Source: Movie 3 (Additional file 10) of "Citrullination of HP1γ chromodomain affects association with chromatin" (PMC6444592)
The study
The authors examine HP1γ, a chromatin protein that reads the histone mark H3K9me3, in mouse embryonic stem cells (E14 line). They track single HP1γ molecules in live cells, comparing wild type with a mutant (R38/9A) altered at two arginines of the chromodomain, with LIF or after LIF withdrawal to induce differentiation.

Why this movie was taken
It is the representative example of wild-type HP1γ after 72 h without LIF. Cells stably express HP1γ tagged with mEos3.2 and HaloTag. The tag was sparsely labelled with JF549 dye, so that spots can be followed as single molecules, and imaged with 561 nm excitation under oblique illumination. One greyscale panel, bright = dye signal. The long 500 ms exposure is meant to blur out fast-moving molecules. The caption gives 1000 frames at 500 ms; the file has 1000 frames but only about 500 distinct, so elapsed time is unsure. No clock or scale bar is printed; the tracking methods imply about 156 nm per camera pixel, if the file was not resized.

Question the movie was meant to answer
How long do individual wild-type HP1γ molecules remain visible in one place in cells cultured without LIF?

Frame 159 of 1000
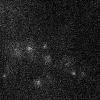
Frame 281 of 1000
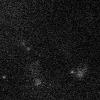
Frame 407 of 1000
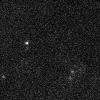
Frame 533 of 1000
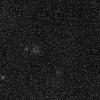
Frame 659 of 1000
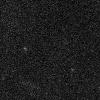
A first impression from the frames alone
Three distant HP1γ sites turn slowly together, as if the nucleus rotates by a few degrees. Seen, read roughly from the contact sheets: the left-edge site creeps downward, the left-of-centre site drifts left, and the lower-right place sits higher when reoccupied near frames 656-742 than near frames 281-407. The line joining the two long-lived sites turns by about 3 to 4 degrees between frames 58 and 656, while its length stays within about 2 to 3 percent. From frame 400 to 656, the line from the left edge to the lower right turns by a similar 2 to 3 degrees in the same direction. Inference: this looks like one near-rigid rotation, so the earlier note that the two sites 'shift relative to each other' need not mean independent chromatin motion. It would also mean the lower-right visits return to the same chromatin after rotation, which supports a real preferred locus. Established knowledge: nuclei in living cells can rotate. Rotation of the whole cell or colony, or stage drift with rotation, is the main alternative.

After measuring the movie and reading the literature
Three of five HP1γ sites turn together
In one movie of a differentiating stem-cell culture, three of five testable HP1γ sites, up to 11 micrometres apart, swing about five degrees the same way, but one site turns only half as far and another does not follow, so the view does not turn as one solid body.

HP1γ molecules held on chromatin show where that chromatin goes. The first reader proposed that three distant sites in this LIF-withdrawn movie turn as one near-rigid body, perhaps a rotating nucleus.

What could not be tested comes first. There is no nuclear outline, DNA marker or fixed bead, and none of the 3 other movies has two distant long-lived sites. The cause of any turn is therefore untested, and there is no repeat.

What is seen: of five sites testable during the turn, three agree. The line between the left-edge site (L) and the left-of-centre site (C) turns from about 48-49° to 54° with about 2% change in length. One lower-right site (R) follows: L–C, L–R and C–R turn 5.9°, 5.2° and 6.0°, and a single 5.5° rotation leaves 0.7 px² unexplained against 28 for a plain shift. L and C, without using R's later positions, predict R to 0.9 px, against 3.0 if it stood still. Three sites wandering independently would rarely do this in simulation (2% or less), though I did not correct for picking these three.

What goes against it: the 'revisited lower-right place' is two places, both bright together in frames 647-649. The second, P, turns only half as far, and the gap to R opens from 5.3 to 7.8 px. U, beside C, does not follow. Both P and U are predicted better by standing still than by rotating. My test of turning all other spots back by the measured angle looked strong, but its gain disappears once R and P are left out and is almost gone without R alone. So only one of three outside sites fully confirms the turn defined by L and C.

My reading: a real shared turn probably contributes (about 65%), mixed with local motion of the order of 1-2 px. The reader was right that L and C need not be moving independently, and that R's visits can be one place carried on an arc, although a blinking dye or different loci are possible. 'Near-rigid' is not supported. 'Nucleus' is not shown: L and R lie about 10.8 µm apart, more than the nucleus width in Fig. 5b, so a turning cell or colony is at least as likely.

The source paper measures residence times and does not show this in the text and Figs 4-7 examined; Fig. S6 was unavailable. Rotation of cells or nuclei in tracking videos of mouse pluripotent cells is already in print (PMC13039108), and correction for rotation plus deformation is older (PMC535927). This is one further example, useful mainly as a caution before small shifts or revisits in this movie are interpreted.

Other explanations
Likelihoods are of the main cause.
1. Nucleus turning in its cell (25%) or whole cell/colony turning (35%): same pixels, not separable. The 10.8 µm span favours the larger body (inference).
2. Independent wandering of loci, with three sites agreeing by chance (about 25%). For: 2 of 5 testable sites do not follow, and residuals (1-2 px) are comparable to drift of single sites in the other movies. Against: simulated odds above; persistent transverse L-C motion.
3. Tilt, shear or deformation of the cell, not rotation (about 10%). For: P-R opens 2.5 px, C-R lengthens 2%. Against: L, C, R lengths otherwise hold and compact spots keep width about 1.0 px.
4. Stage, camera or field rotation, or other bulk motion (about 5%). Against: U and P do not follow; no bead to exclude it. Plain stage shift is rejected as the whole cause (residual 28 against 0.7 px²).
Cross-cutting doubt: R seen in separate bursts may not be one locus (about 15%); its visits lie near the predicted arc, but dark gaps leave identity unproven.

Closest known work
Nearest: PMC13039108 (opened by keyword), Klf4 locus tracking in mouse pluripotent cells, reports movement or rotation of the cell or nucleus in a subset of tracking videos and an analysis to rule out its effect. Same: rotation seen in locus tracks of such cells. Left as new: only that HP1γ binding sites in this movie show it, with unequal turning of neighbouring sites.
PMC535927 (opened by keyword): corrects nuclear particle tracks for translation, rotation and local deformation; covers the mixture seen here in principle.
PMC8742348 (opened by keyword): ES-cell cytoskeleton and nucleus; cites microtubules as rotating the nucleus and leaves it to test.
PMC8548522 (opened by keyword): corrects shared substrate movement in mouse ES cells; a shared displacement in the passages read.
PMC11472046 (opened by keyword): HP1-family single-molecule residence; no rotation in the passages returned.
PMC10022681, PMC9302598: opened by keyword, no match.

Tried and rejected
- Near-rigid rotation of everything: rejected; fits 3 of 5 testable sites.
- De-rotation clustering as independent proof: rejected; the gain comes from R.
- One revisited lower-right place: rejected, there are two.
- One molecule hopping between P and R: overlap 2 frames against 10 expected, p 0.03, but both fully bright in frames 647-649.
- Pure shift: rejected.
- Outline from haze: not decisive.
- Repeated frames among the 500 kept: none found.
- M before the turn: uninformative. B: no second time point passed the stricter spot-width gate.

